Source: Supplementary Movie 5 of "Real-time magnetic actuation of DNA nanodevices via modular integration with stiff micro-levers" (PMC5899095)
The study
The authors build nanoscale devices from folded DNA (DNA origami), join them to micron-long stiff DNA lever arms carrying a 1 µm superparamagnetic bead, and test how the assemblies respond to external magnetic fields. There are no cells; everything is in buffer in a flow channel.

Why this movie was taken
It is one of two example recordings of the rotor assembly under the same conditions. A DNA base platform is fixed to the coverslip by biotin-streptavidin. A rotor arm is joined to it by a flexible single-stranded DNA link, and lever arms extend the rotor arm. A bead is attached to one lever end. The lever arms are labelled with Alexa 488, shown here in cyan; no separate colour for platform or bead is described for this movie. An in-plane precessing field of 40 Oe is applied at 1 Hz. Imaging is TIRF, single panel, scale bar 1 µm. No clock is printed and the frame interval is not stated; many frames in the file are repeats.

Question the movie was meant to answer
How, if at all, do the position and orientation of the labelled rotor assembly change over time in the applied field?

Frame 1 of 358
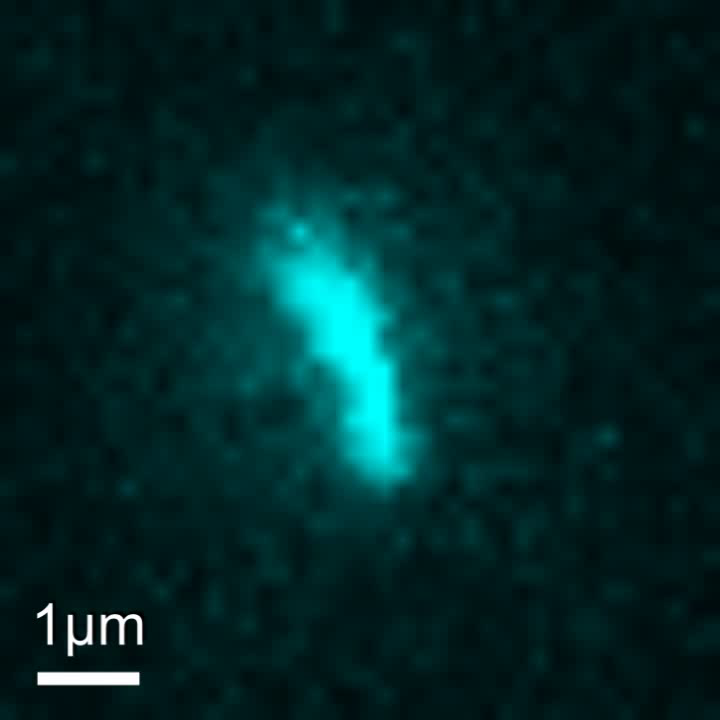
The machine here is a single DNA origami rotor built to turn a rotating magnetic field into rotation of a nanoscale swivel. Its base platform is held to the coverslip by biotin-streptavidin, and its rotor arm joins the platform through flexible single-stranded DNA, which should act as a low-resistance joint. The lever arms stiffen and lengthen that rotor arm, so a superparamagnetic bead at one lever end can swing it around the pivot. Because the bead carries far more magnetic material than a nanoscale particle could, its torque should outweigh thermal agitation, while viscous drag opposes the motion. The experiment asks whether the assembly follows the 1 Hz field, lags, sticks or merely jiggles.

In this frame the Alexa 488-labelled levers form one continuous rod about 3 µm long, so the assembly is intact and lies largely within the thin TIRF layer near the glass. The rod is slightly bent or kinked, perhaps at a junction between lever segments or through motion during the exposure. One end is fainter and more diffuse; probably it is lifted from the surface, as a 1 µm bead could do, or is moving more, but the unlabelled bead and pivot cannot be located yet. A single orientation cannot show whether the rotor is turning.

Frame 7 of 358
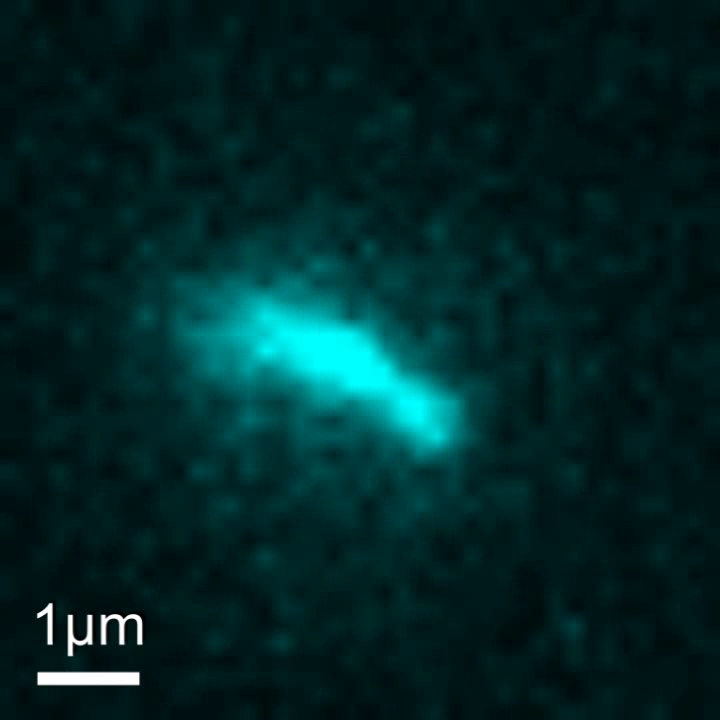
The rotor has turned on its base rather than drifting across the coverslip. Taking the shortest path, the levers swung about 40–45° counter-clockwise, with both ends moving in opposite directions around a nearly stationary region within the rod. That is the motion expected if the fixed platform holds the rotor arm there and the single-stranded DNA link lets it swivel, with unequal arms of roughly 1.2 and 1.7 µm.

The longer arm carries more of the Alexa 488 signal near the pivot but keeps the broader, fading tip, so this pattern travels with the assembly. The idea that its tip is held above the glass, perhaps by the bead, remains open, as does simple blur, since a longer arm's tip moves further. The slight bend also turned with the rod in the same sense, so it is more likely a compliant or angled junction than motion blur.

Magnetic torque on the bead could have driven this turn, but one step cannot exclude thermal swivelling, a longer turn the other way, or establish the rate.

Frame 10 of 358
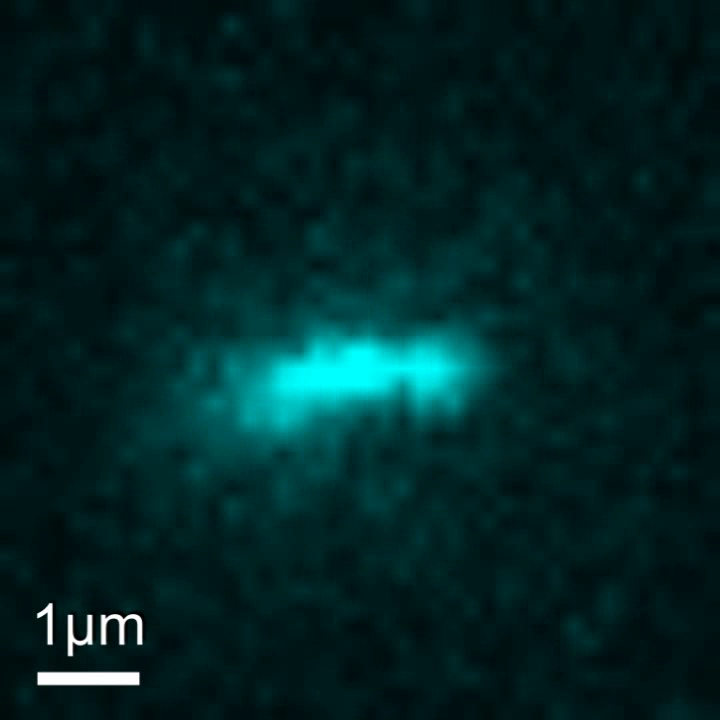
The rotor has swivelled again in the same sense, by roughly 35° counter-clockwise along the shortest path, bringing the net turn since the start to about 75–80°. The lever arms swept in opposite directions while the rod still crossed the same spot on the coverslip, which supports a single fixed pivot at the base platform. The new orientation appears in one step between distinct exposures; the identical frames before it are repeats, so they do not show the rotor pausing.

Two successive turns the same way favour the precessing field pulling the bead and rotor round, because thermal swivelling would often reverse. Two steps still cannot prove it, nor show that the rotor keeps pace with 1 Hz.

The bend again keeps its sense, so it rotates with the levers. The longer arm's outer part is faint, making that arm look shorter; probably it has risen further out of the TIRF layer or is moving during the exposure.

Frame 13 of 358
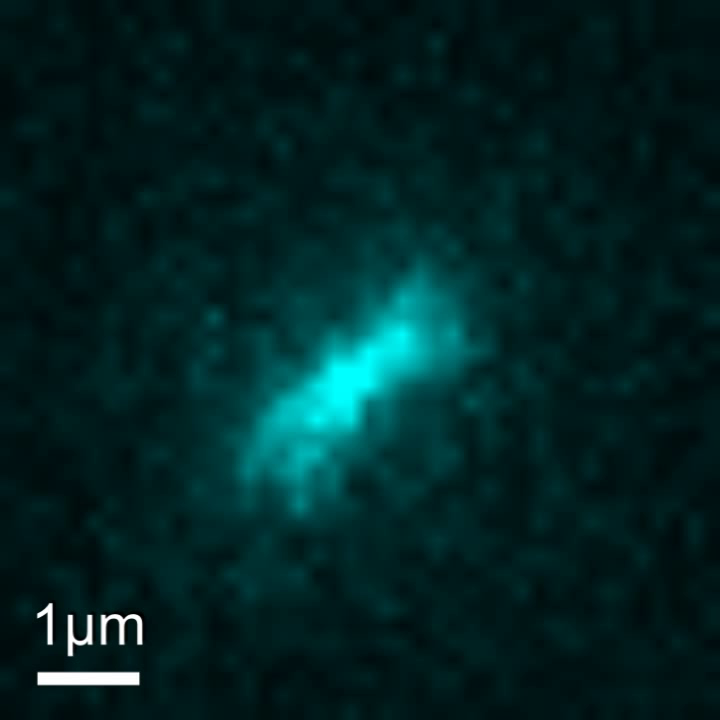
The rotor has kept swivelling about its anchored platform, by another 35–40° counter-clockwise along the shortest path, for a net turn of about 110–115°. Three similar steps in one direction make thermal swivelling less likely and fit a bead drawn steadily round by the precessing field, with torque overcoming drag. Without the frame interval, though, the matching to 1 Hz is untested.

The levers now look narrow and bright near the middle but splayed and dimmer at both ends. That bow-tie shape is what a rod would leave if it rotated during the exposure, because its tips travel furthest while the part over the pivot barely moves. Tilting or flexing of the levers could also contribute.

The arms look more alike than before because the shorter one has splayed too, but the other still reaches further from the pivot, about 1.65 against 1.2 µm, and still carries more signal. The asymmetry of the assembly is therefore intact, while the fixed bend is hard to distinguish from blur.

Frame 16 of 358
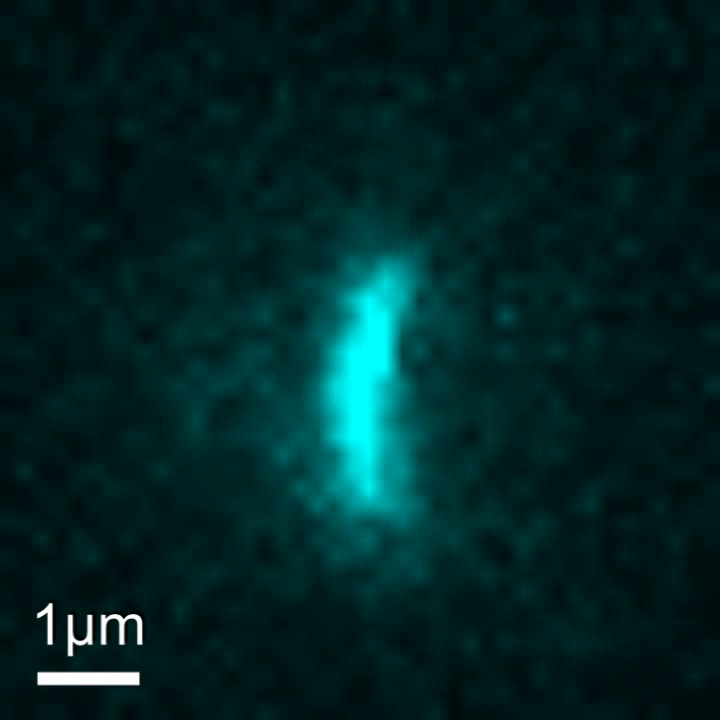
The rotor has swivelled on about its platform, by just over 40° counter-clockwise along the shortest path, bringing the net turn to about 155°. The levers still cross the same spot, so the biotin-streptavidin anchor is holding while the single-stranded DNA link lets the arm turn. Four similar steps in one direction, between about 34° and 44°, fit a bead pulled round at a fairly even average rate. Steps of this size would match 1 Hz if distinct exposures were about 0.1 s apart, but that interval is unknown.

The levers are now sharper along most of their length, and the shorter arm has lost its splay. Since the step itself was no smaller than the others, the sharpening does not show slower rotation overall; the rotor may have moved less within this exposure, or its levers lay closer to the glass. A gentle bend is visible again, which supports a compliant or angled junction. The longer arm again fades into a faint outer tail, consistent with a raised lever end or with the greater travel of that tip, though the bead remains unseen.

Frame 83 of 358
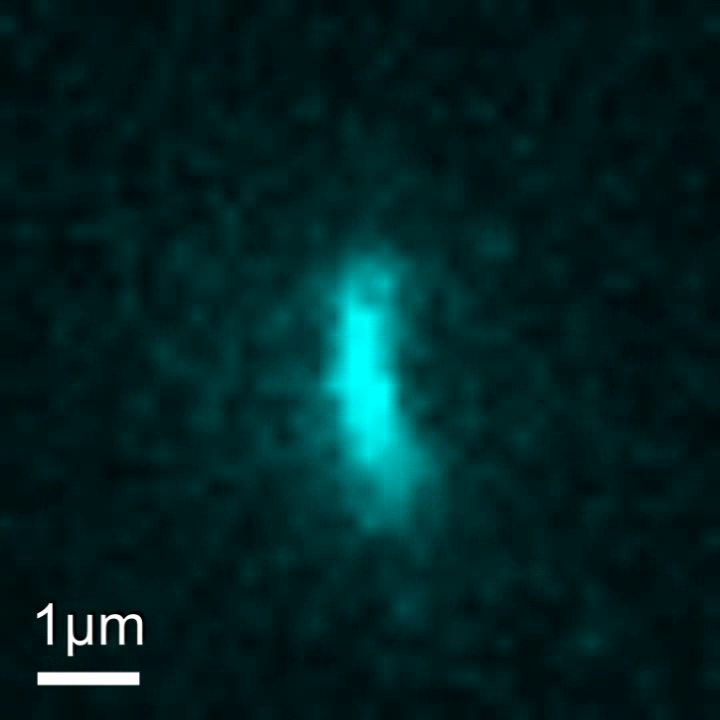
The rotor is still turning on the same anchor, and its motion has become sustained, one-way rotation. It has completed about two more turns since frame 16, averaging about 36° per distinct exposure without a reversal or stall. The latest stretch shows the longer, diffuse-tipped arm sweeping counter-clockwise through about 180° in five steps, mostly 35–40° each. That arm stays identifiable throughout, so this is a genuine half-turn rather than a rocking rod. A full turn takes about ten distinct exposures, so the rotor has neither slowed lastingly nor stuck; one step near frame 37 was only about 24°. Thermal swivelling is now a poor explanation; the precessing field probably drives the bead, though the rate cannot be set against 1 Hz without the exposure interval.

The levers still cross the same spot, so the biotin-streptavidin anchorage and flexible DNA link have survived repeated loading without visible damage. The bend reverses sides after the half-turn, confirming that it belongs to the assembly. The arm asymmetry is equally persistent: the longer arm keeps more signal near the pivot and usually the broader tip, perhaps because the unseen bead raises that end or because its tip travels further.

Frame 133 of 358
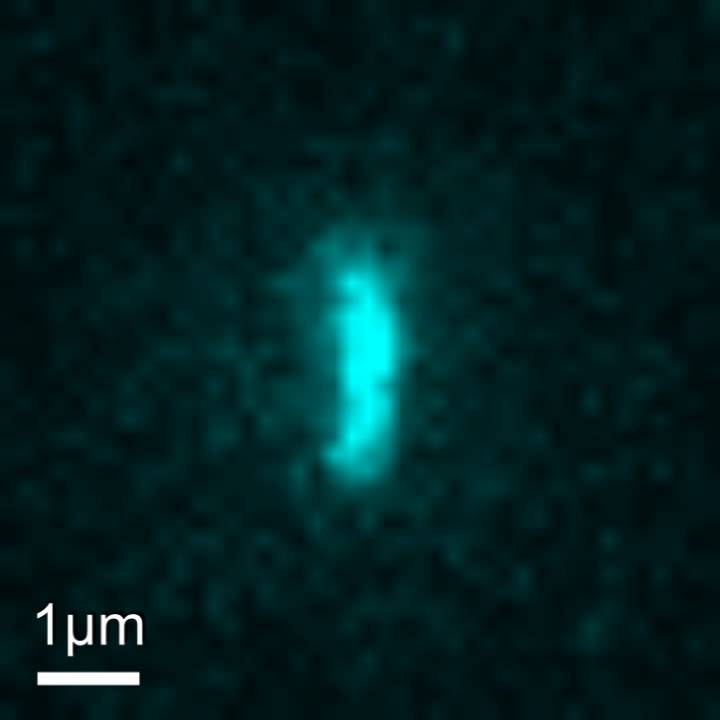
The rotor kept turning one way but lost its even pace for about a turn, the first clear disturbance of the drive. Between frames 90 and 106 its steps shortened to roughly 19–31°, and it fell about 60° behind the steady pace by frame 113. The longer arm meanwhile appeared to reach about 2.2 µm from the pivot and brightened, stretching the whole rod to 3.3–3.5 µm. The rotor then partly made up the loss with steps mostly of 42–45°, eight to nine exposures per turn, as that arm shrank to about 1.3 µm and dimmed. It never reversed or stopped.

The arm probably tilted down toward the glass, bringing more of it into the TIRF layer, where drag or brief contact slowed it; then it lifted and ran more freely. Neither the bead nor the height is seen, and a tilting lever can distort its apparent angle. The shorter arm kept its length and the rod kept crossing the same spot, so the anchor and link held.

A perfectly isotropic superparamagnetic bead would align its magnetization with the field and feel no torque. Real 1 µm beads are expected to have a weak anisotropy axis (PMC12895231), which is probably what the field pulls round. Recovery after the lag fits a magnetic torque restoring the bead toward the field. Synchrony with 1 Hz remains untested.

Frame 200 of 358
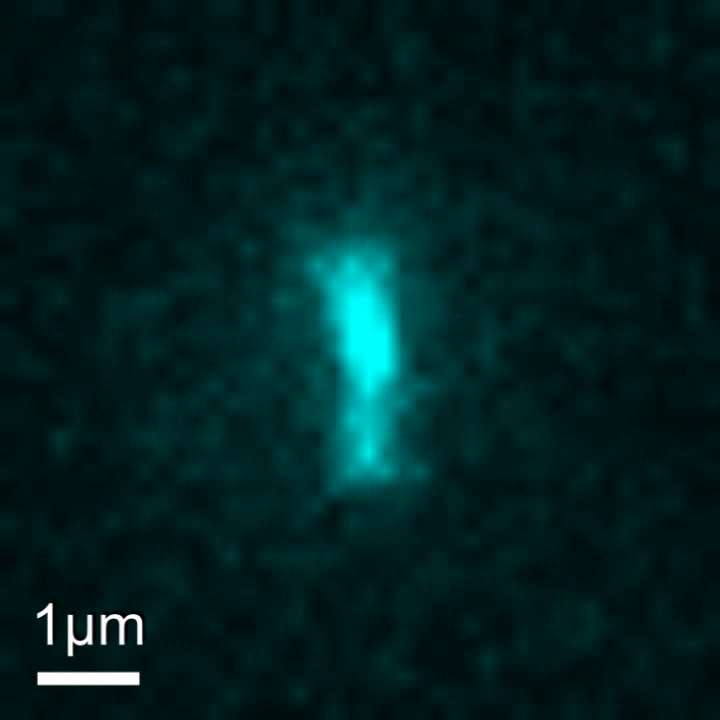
The rotor has returned to an even one-way turn about the same anchor, so more than half the recording has passed without its DNA link binding up or the biotin-streptavidin attachment giving way. Since frame 133 it has made about two turns at an average of 36° per distinct exposure, and in the latest stretch the levers swung counter-clockwise through about 190° in five steps of roughly 35–43°, with no visible reversal. That is nine to ten distinct exposures per turn, close to the rate in the first frames, so the earlier slowing left no lasting loss of drive. The rod crosses the same spot at about 2.5–3 µm, so no lever segment has visibly been lost.

Followed through this half-turn, the longer arm carries both the brighter stretch near the pivot and the broader tip. Bright core and diffuse tip therefore belong to one arm rather than trading places. Changing tilt, flexing and motion blur decide which feature stands out, and this pattern alone does not show which end bears the bead. Synchrony with 1 Hz remains untested.

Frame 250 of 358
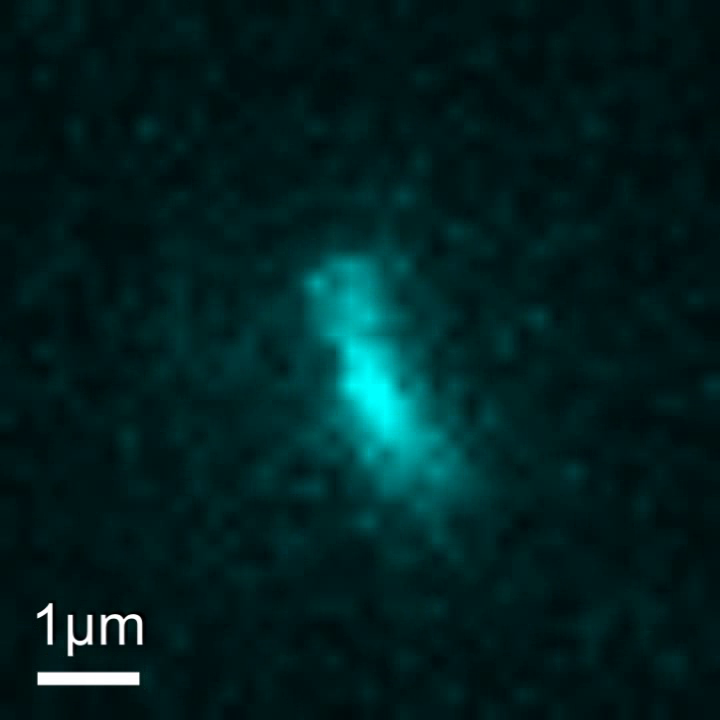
The rotor is still under one-way drive, but its longer arm has been hiding from the TIRF layer. Between frames 230 and 247 that arm reached only about 1.2–1.35 µm and dimmed, shrinking the rod to about 2.4 µm before it began to lengthen again, now to about 2.65 µm. Most likely the arm tilted up from the glass; a lost segment would not grow back.

The pace changed around the same time. The rotor slipped about 20° behind steady rotation by frame 230, then caught up: over the latest stretch it swivelled counter-clockwise through about 210–215° in five steps of roughly 38–54°, with no visible reversal. That is eight to nine distinct exposures per turn, so I see no sign that the DNA link is stiffening or that magnetic torque is losing to drag. A raised arm meeting less drag near the glass could explain the quicker turning, but tilt also distorts the apparent angle. The levers still pass over the same anchored spot.

The two largest steps, about 54° and 43°, end with broadened lever tips, including now, as expected if the arm moved faster during those exposures. The brightest segment stays on the longer arm through the half-turn, though this does not identify the bead-bearing end. Without the exposure interval, synchrony with 1 Hz is unproven.

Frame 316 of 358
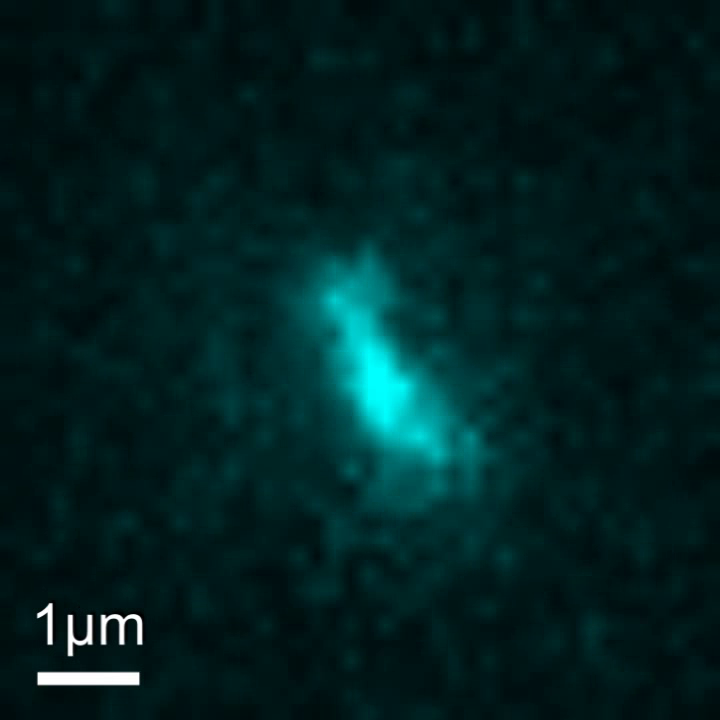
The rotor is in the same driven state late in the recording, with no sign of seizing, detaching or losing lever segments. In the latest stretch the levers swivelled counter-clockwise through about 190° in five steps of roughly 30–45°, with no visible reversal. That is nine to ten distinct exposures per turn, as at the start, and the two turns since frame 250 averaged the same 36° per exposure. Single steps varied more, from about 26° to 49°, so the drive is steady on average rather than uniform. Magnetic torque probably still overcomes drag and the single-stranded DNA link still swivels freely. The assembly crosses the same spot as before, so the biotin-streptavidin anchor is holding.

One arm stays narrower through this half-turn while the brighter core and more diffuse tip stay on the other, supporting a real lever asymmetry, though not identifying the bead end.

Larger steps tend to end with broader tips here: the 43° step into this frame leaves both tips spread, while the preceding 33° step ended sharpest. The match is loose, so faster motion during the exposure probably explains only part of the blur, with flexing or tilting adding to it. The unknown exposure interval still leaves synchrony with 1 Hz untested.

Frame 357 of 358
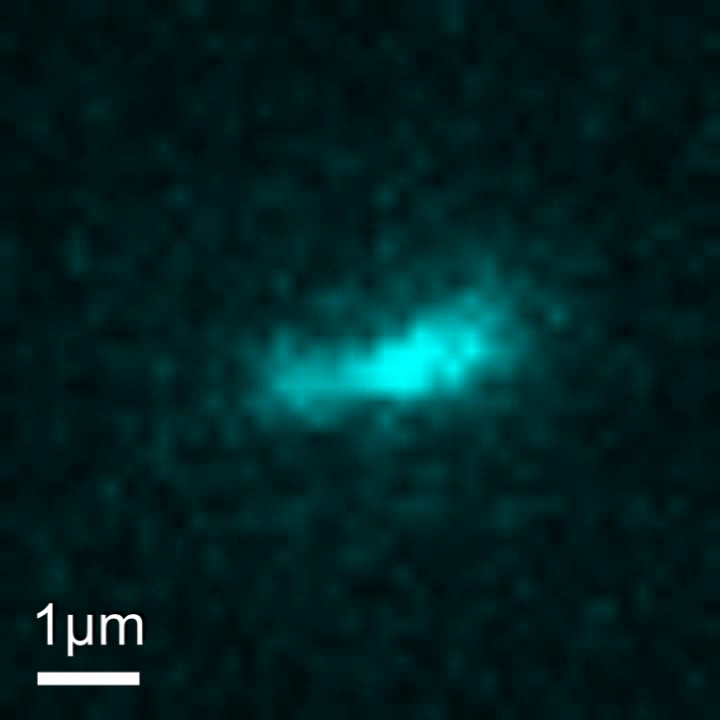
The rotor ends the recording as it began, turning one way on its fixed anchor. In this last stretch the levers swivelled counter-clockwise through about 180–185° in five steps of roughly 30–40°, with no visible reversal. That is about ten distinct exposures per turn, matching the first steps, so the DNA link has not measurably stiffened and the biotin-streptavidin attachment has held to the end. The levers measure about 2.75 µm against 3.1 µm at the start, while their Alexa 488 signal is roughly a fifth to a quarter weaker than early on. Gradual bleaching could make faint tips drop from view, so this need not mean lost segments.

The bright core and generally broader tip stayed on the longer arm through the half-turn, confirming that this is true rotation and that the lever asymmetry is real. In one exposure midway both tips splayed about equally, so changing tilt, flexing or motion during the exposure still modulates the pattern.

The stable average pace and direction are what a magnetically driven bead following the precessing field should produce, with torque exceeding drag and thermal agitation. Locking to 1 Hz remains likely but unproven without the exposure interval.

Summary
The rotor converts an external magnetic field into continuous rotation of a DNA joint. Biotin-streptavidin holds the base platform to the coverslip, single-stranded DNA forms a low-resistance swivel, and the stiff levers probably carry the unseen bead's torque to it. The swivel was already turning in the first steps (frames 1–16, about 155° counter-clockwise) and continued to frame 357. Over 106 steps between distinct exposures it advanced about 10.7 turns, averaging 36° per exposure, or one turn in about 33 movie frames, without a reversal, full stall or missed turn. The pace was not uniform. Near frames 93–106 steps fell to 19–31° while the longer arm looked longer and brighter, leaving the rotor about 60° behind by frame 113; it partly caught up with steps mostly of 42–45° as that arm shrank and dimmed. A smaller lag and catch-up, with steps up to 54°, followed around frames 230–250. The levers kept crossing one spot, so anchor and joint held, while apparent length varied between 2.4 and 3.5 µm. If the rotor was locked to 1 Hz, the recording lasted about 11 s.

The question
The assembly stays in place while its orientation advances counter-clockwise through nearly 11 turns. The movie answers this clearly: frames 1–16 show the stepwise swing about one pivot, every later step goes the same way, and one arm stays brighter throughout, which rules out a rod stepping about 144° the other way.

It answers only partly whether the field causes this and whether the rotor locks to it. There is no field-off stretch, exposure interval or visible bead here. The study's other recordings help: a thermally fluctuating lever steps either way equally often with no net turn, and in a rotating field bead-bearing levers sweep full rings while a lever without a bead does not. A periodic magnetic drive is therefore strongly favoured. Faster aliased rotation is formally possible, though the mostly limited blur makes it unlikely.

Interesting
First, the two arms are never quite opposite: the assembly has a lasting bend of about 12°, always in the same sense, matching the kink in frame 1. It probably reflects an angled or compliant junction. High confidence in the bend, low in its cause; compare with levers imaged flat and stationary.

Second, the arms differ persistently, about 1.7 and 1.2 µm, and the longer one is brighter near the pivot with usually the broader tip. Only the longer arm's apparent length changes much. When it looks longer the rotor tends to take smaller steps, a weak correlation. Perhaps that arm tilts toward the glass and meets more drag, then lifts and speeds up; tilt may also distort the apparent angle. Moderate to low confidence; image bead and platform in separate channels and vary TIRF depth.

Third, the rotor lags by tens of degrees and recovers without skipping a turn, so it probably runs below the frequency where drag makes it slip. The companion rotor driven at 2 Hz does sometimes stall. Moderate confidence; raise the frequency or lower the field until slips appear, logging field phase. That threshold would estimate the drag and joint resistance.

